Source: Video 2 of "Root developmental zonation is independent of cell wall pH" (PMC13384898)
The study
The authors ask how the acidity of the cell wall relates to cell elongation in Arabidopsis thaliana roots. They built a ratiometric pH sensor anchored to cellulose, and compare it with sensors published earlier.

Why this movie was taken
It shows one of the earlier sensors, apo-pHusion, which is secreted freely into the apoplast (the space outside the plasma membrane) and has no cellulose-binding part. A living root growing on solid half-strength MS medium without sucrose was filmed on a spinning disk confocal with a 20x objective. Panels from left to right: EGFP (green, the pH-dependent protein, dimmer when more acidic), mRFP1 (magenta, the largely pH-independent reference), merge, and segmented ratio (green divided by red signal, kept only in segmented areas; no colour key is printed). No treatment is stated. The printed clock (hh:mm) runs from 00:00 to 11:00 over 67 frames, so about 10 min apart. Scale bar 100 µm.

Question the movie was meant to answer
Where in the root is the signal of this freely secreted sensor found, and how do its two channels and their ratio look as the root grows?

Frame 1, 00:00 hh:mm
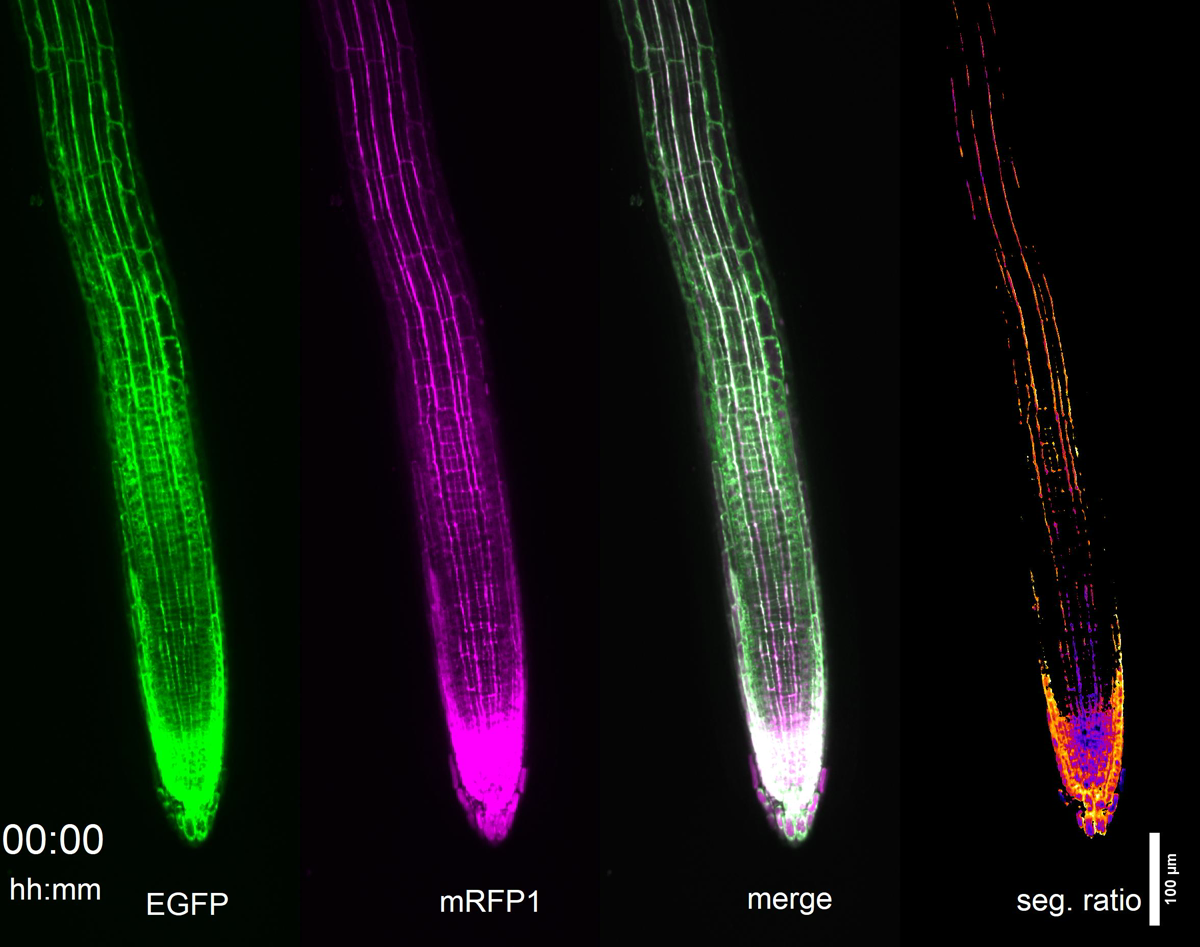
An Arabidopsis root grows by making cells in the meristem, just behind the root cap, and then lengthening them as they are displaced shootward; here short, stacked cells give way to long ones along each file. In the acid-growth model, plasma-membrane H⁺-ATPases acidify the wall, wall-loosening proteins such as expansins act, and turgor stretches the cell. Apo-pHusion should report that wall pH, but it must first pass through the near-neutral ER and the Golgi, and once secreted nothing tethers it to cellulose.

At the start, the sensor is not confined to walls. mRFP1 concentrates along the longitudinal walls between inner files, whereas EGFP also fills grainy interiors in the outer meristem, probably as sensor still in the secretory pathway. In young elongating outer cells, EGFP rims large spaces that keep a faint, even mRFP1 signal. These are probably vacuoles that have received sensor: EGFP (pKa about 6) is quenched where mRFP1 (pKa 4.5 or lower) still shines (PMC6032295). Terminal and edge cap cells likewise hold mRFP1 inside EGFP rims. The cap and distal meristem are brightest in both channels.

The segmented ratio keeps mostly inner walls and the tip, losing much of the outer tissue. The tip's core differs from its flanks, but without a key, and with near-saturated signal and intracellular sensor there, this cannot be read as a wall-pH gradient.

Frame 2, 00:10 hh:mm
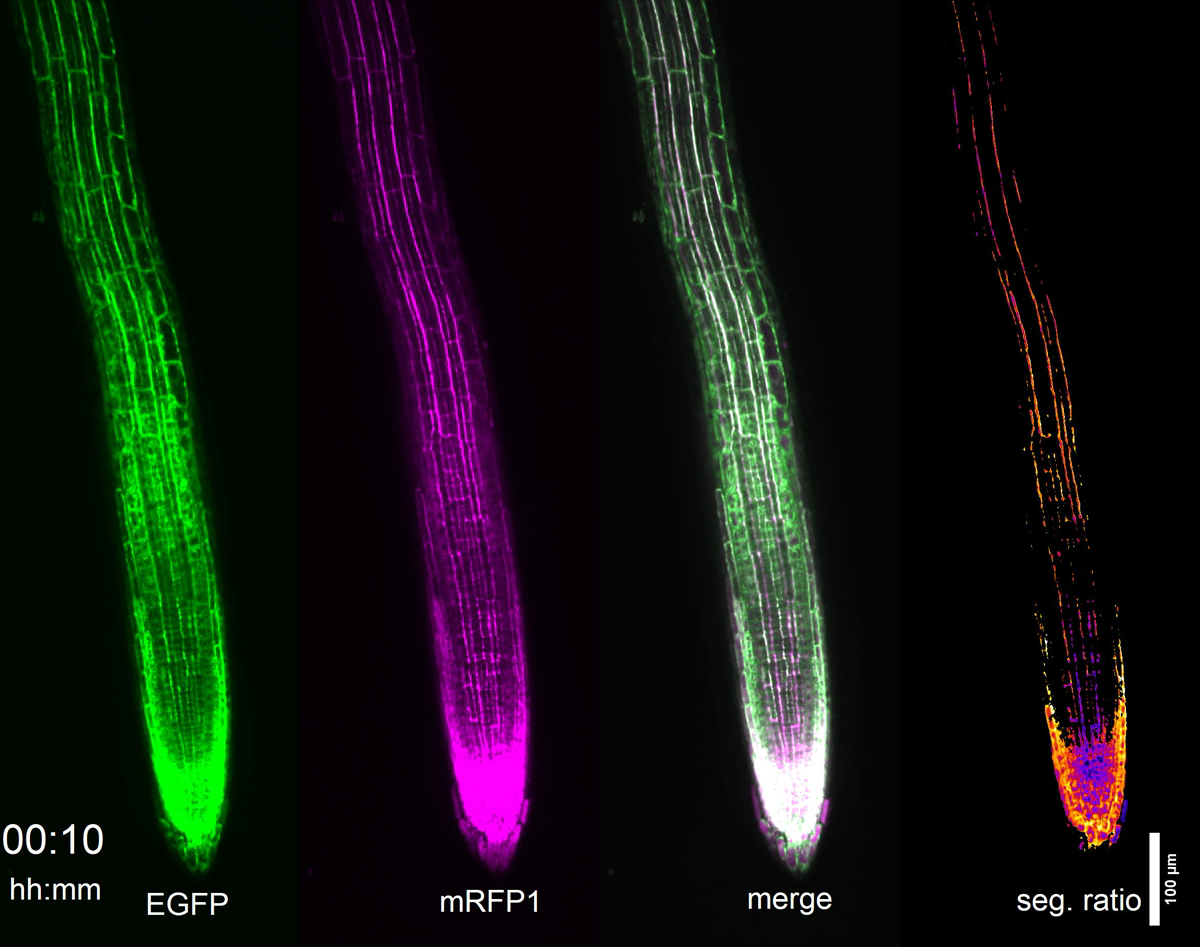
Cells behind the meristem are elongating and pushing the root tip forward. The tip advances roughly 35 µm in 10 minutes, while cross-walls in the long cells near the shootward end of the field shift by only about 10 µm. That leaves roughly 25 µm of lengthening between them, though drift may account for part of the total movement. The distal meristem and cap travel almost as a block, with little change in spacing between the lowest cross-walls and the tip. Most of the extension lies shootward of the upper end of the lateral root cap, as expected where vacuole-filled cells stretch their walls under turgor.

The sensor's distribution persists: mRFP1 marks inner walls, while EGFP still fills outer cell interiors. These look grainier near the start of elongation, but a small focus shift could explain that. The ratio keeps the same core–flank difference at the tip. Fewer terminal cap cells are segmented as their signal dims, so growth brings no clear pH change here.

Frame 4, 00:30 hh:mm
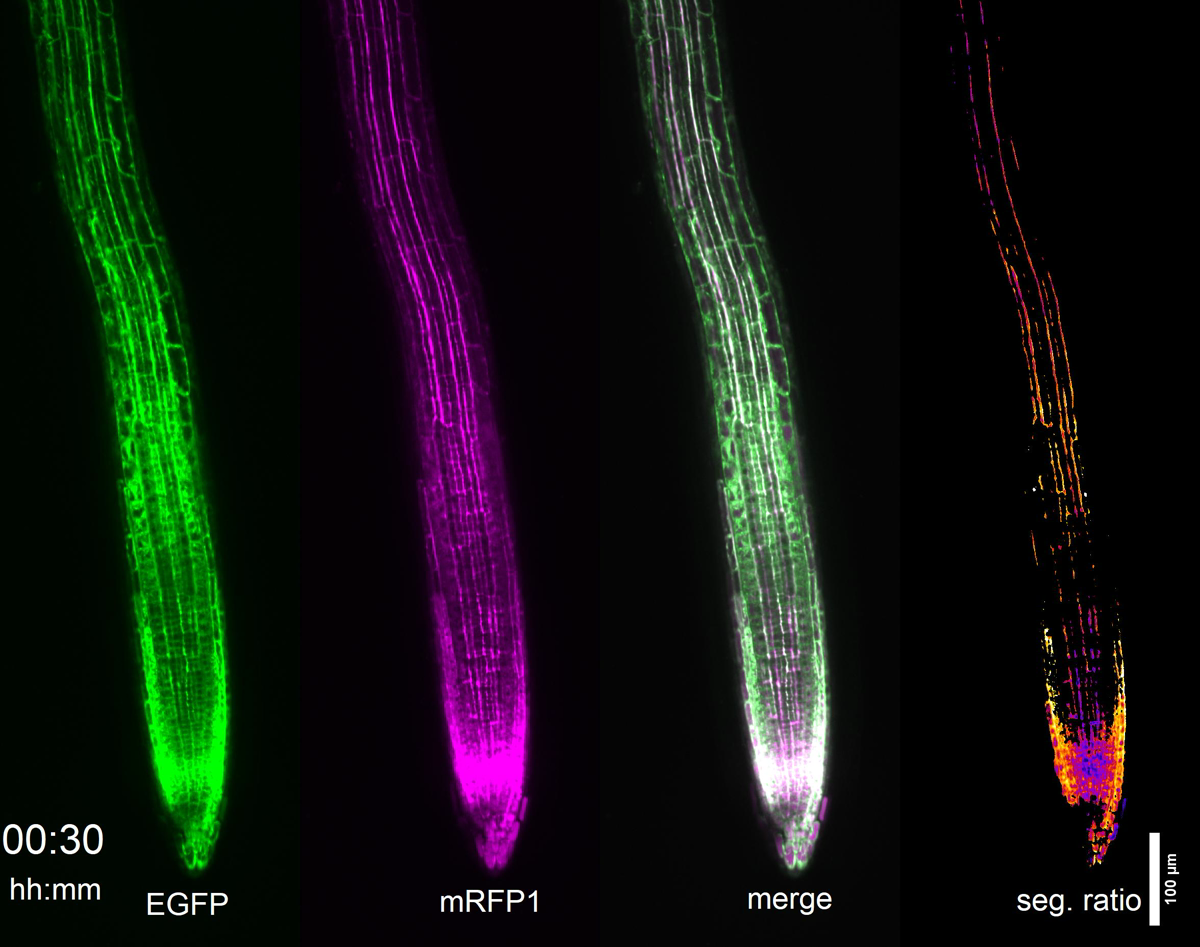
Elongating cells keep adding length between the meristem and the mature end. Relative to the tip, a cross-wall in early elongation shifts shootward by roughly 10–15 µm in 20 minutes and walls further back by about 30 µm, while meristem cross-walls hardly move. The view now follows the tip, so only spacing within the root can measure growth. In the outer elongating cells, EGFP-poor spaces that still hold faint mRFP1 look larger and smoother, consistent with merging vacuoles, though a focus change could contribute.

A dim band crosses the cap. Signal falls first in the terminal cap cells, then progressively more shootward, and the terminal cells are already brightening again while the lower part of the bright core is dim. EGFP and mRFP1 fall and return together, and the same cells recover, so neither acidification nor loss of sensor explains it; something outside the root most likely shades each part in turn as the tip advances. Part of the ratio map disappears there because signal is lost; the remaining core–flank contrast persists.

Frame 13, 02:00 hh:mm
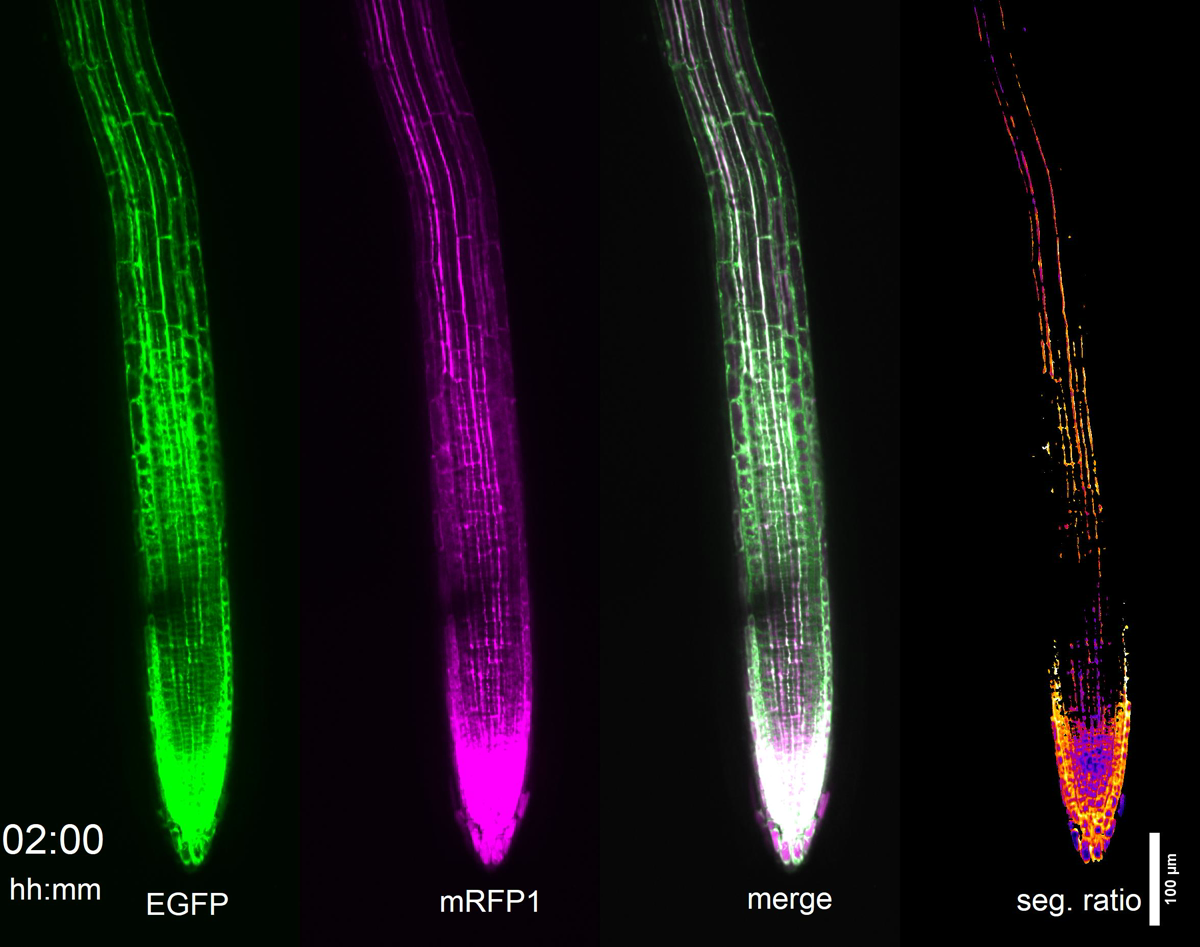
The root keeps growing by cell elongation, but more slowly: relative to the tip, a cross-wall in early elongation moves shootward by roughly 50 µm in 90 minutes and a bend in the older tissue by about 130 µm, while meristem cross-walls shift little. Outer cells entering elongation now hold large spaces with EGFP confined to a thin rim, fitting vacuoles that expand and press the cytoplasm outward. These spaces carry somewhat more mRFP1 than at the start, probably sensor delivered to the vacuole, where acid hides EGFP.

The dim band travels from the cap into the upper meristem, crossing cells that recover their signal behind it. It dims both channels and moves away from the tip at about 2.6 µm per minute on average, easing from just over 3 to near 2. Its first speed matches the roughly 3.5 µm per minute at which the tip advanced at the start, so the root is most likely growing past a fixed obstruction that shades it, and slowing as it does so.

The recovered cap is again intensely bright, and its core–flank ratio contrast returns. The shaded meristem drops out of the segmented map, so that gap is not a pH change.

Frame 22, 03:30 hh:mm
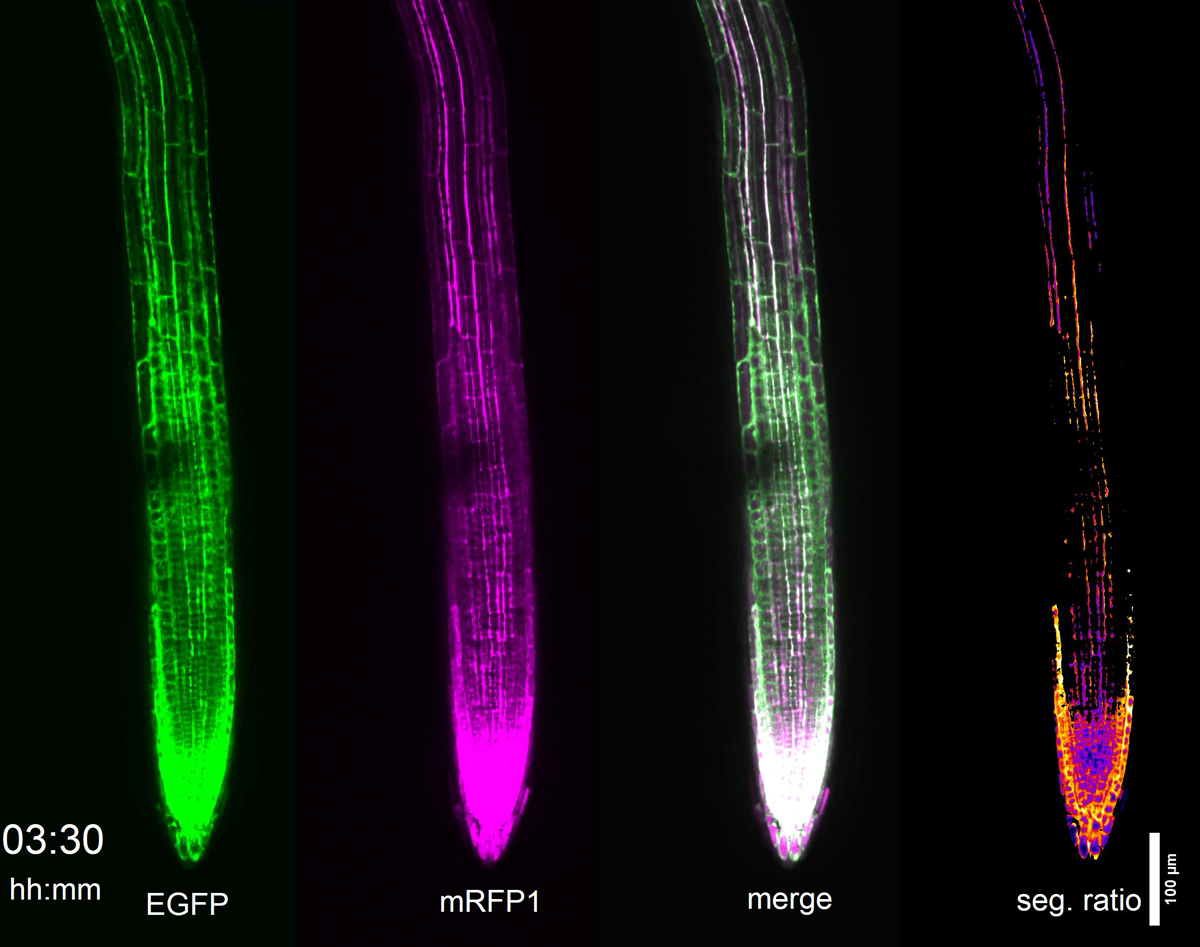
The root is still growing, with cells lengthening as they leave the meristem, but it has slowed clearly. Relative to the tip, the end of a bright inner-wall strand in early elongation moves shootward by about 50 µm in 90 minutes, and tissue about 750 µm back now recedes at about 1.1 µm per minute instead of 1.5. A neighbouring outer cell visibly lengthens, with EGFP as a thin rim around one large space that still holds mRFP1, fitting growth driven largely by vacuolar expansion.

The shadow advances roughly 150 µm to the start of elongation, and the upper meristem behind it recovers both channels. This supports a fixed obstruction; if so, the root grows at about 1.7 µm per minute, down from 2.6.

Recovered meristem walls reappear in the ratio map, and the tip's core–flank contrast persists, but the terminal cap cells have begun to lose EGFP while mRFP1 holds. Inner walls in older tissue shift gradually toward the colours of the tip core, meaning less EGFP relative to mRFP1. More acidic walls could explain it, but so could thinning EGFP-rich cytoplasm or mRFP1 in the vacuoles alongside, because this sensor does not separate them.

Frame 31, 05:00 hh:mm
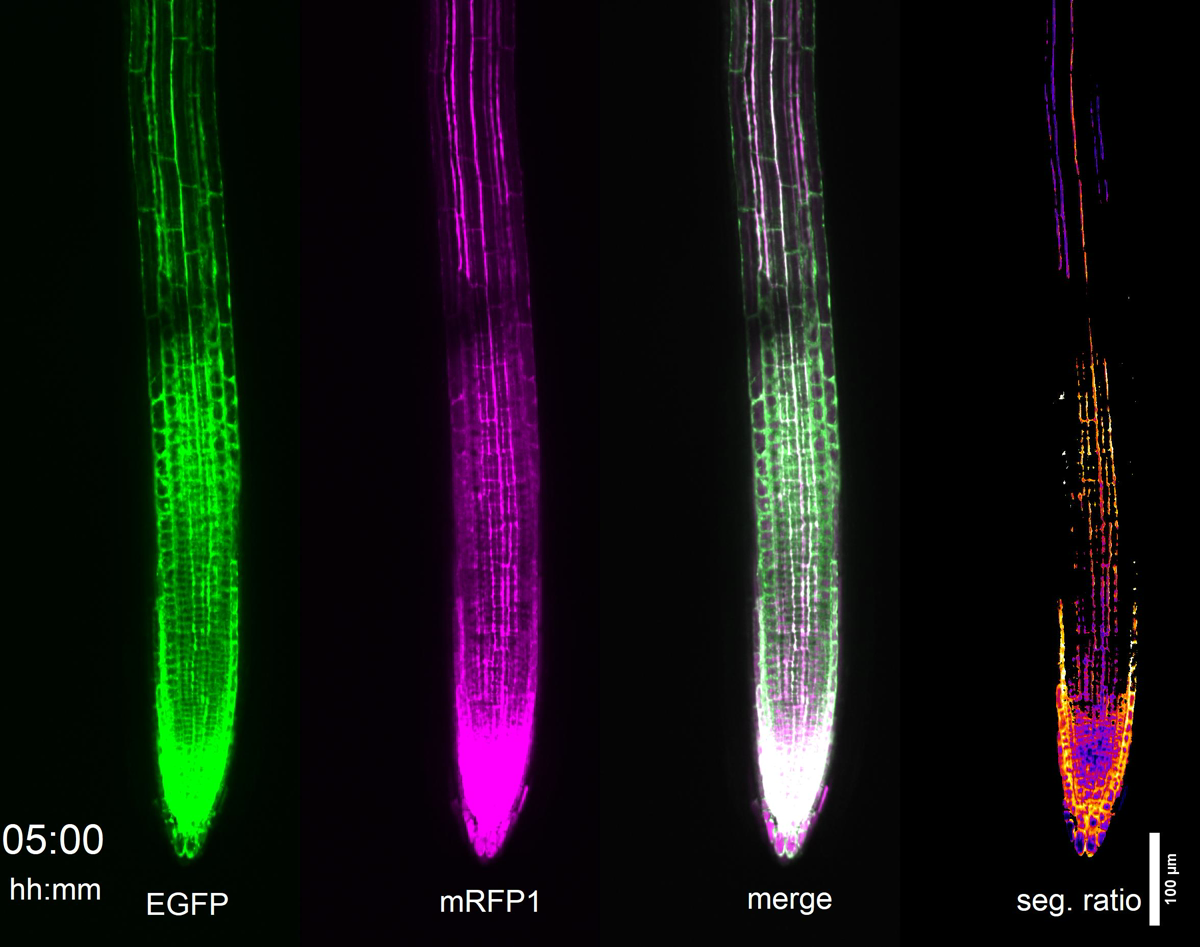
Cells continue to leave the meristem, enlarge their vacuoles and lengthen. The bright inner-wall strand's lower end moves shootward from the tip by about 55 µm in 90 minutes, and tissue at each distance from the tip recedes almost as fast as in the previous interval, so elongation is nearly steady for now. In the outer files entering elongation, EGFP outlines larger spaces filled with a diffuse mRFP1 signal, fitting vacuoles that expand and store sensor while EGFP-bright sensor stays in the surrounding cytoplasm or secretory compartments.

The shadow advances another 150 µm or so into the elongation zone, again about 1.7 µm per minute. It gains on the strand because that tissue is itself still being pushed forward, as a fixed obstruction predicts. Cells behind it recover EGFP and mRFP1, so the ratio gap there is again lost signal.

Ahead of the shadow, the strand's ratio shifts further toward the colours of the tip core while a neighbouring inner wall changes less. Files may therefore differ in wall acidity, but they could equally differ in how much intracellular sensor overlaps each wall. The tip's core–flank contrast persists, but the terminal cap cells keep losing EGFP while their mRFP1 stays bright, fitting acidifying contents or EGFP that is broken down or bleached without replacement.

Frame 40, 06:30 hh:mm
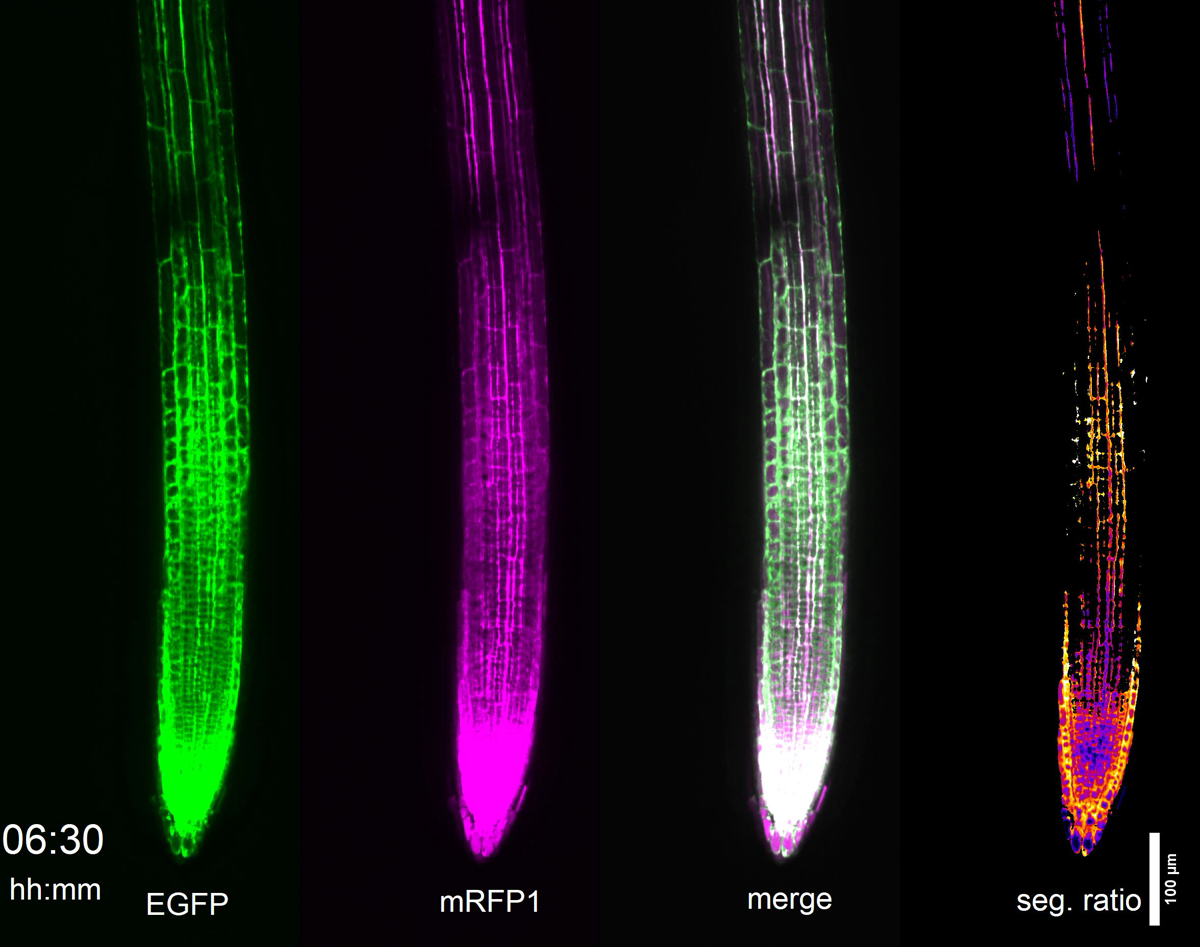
Cells are still expanding as they leave the meristem, but the root is slowing again. A cross-wall in the older tissue moves about 95 µm shootward from the tip in 90 minutes, while an outer cross-wall in early elongation moves only about 20 µm, so most lengthening lies between them. Outer cells there become longer, with EGFP as a thin rim around large spaces where mRFP1 is nearly as bright as at the rim, so these vacuoles probably hold sensor whose EGFP is quenched or degraded.

The shadow advances roughly 115–120 µm, or 1.3 µm per minute, down from about 1.7. It gains only about 20 µm on the older cross-wall, as a fixed obstruction predicts where nearly mature tissue is carried along with little further stretching. It now covers the old strand's lower end, so that is no longer a growth marker.

Recovered inner walls rejoin the ratio map. Scattered fragments with the highest ratio also appear over EGFP-rich outer cells, so the segmentation probably includes intracellular sensor. The older files keep their differing ratios and the tip its core–flank contrast, giving no clear wall-pH shift, while the terminal cap cells go on losing EGFP but not mRFP1.

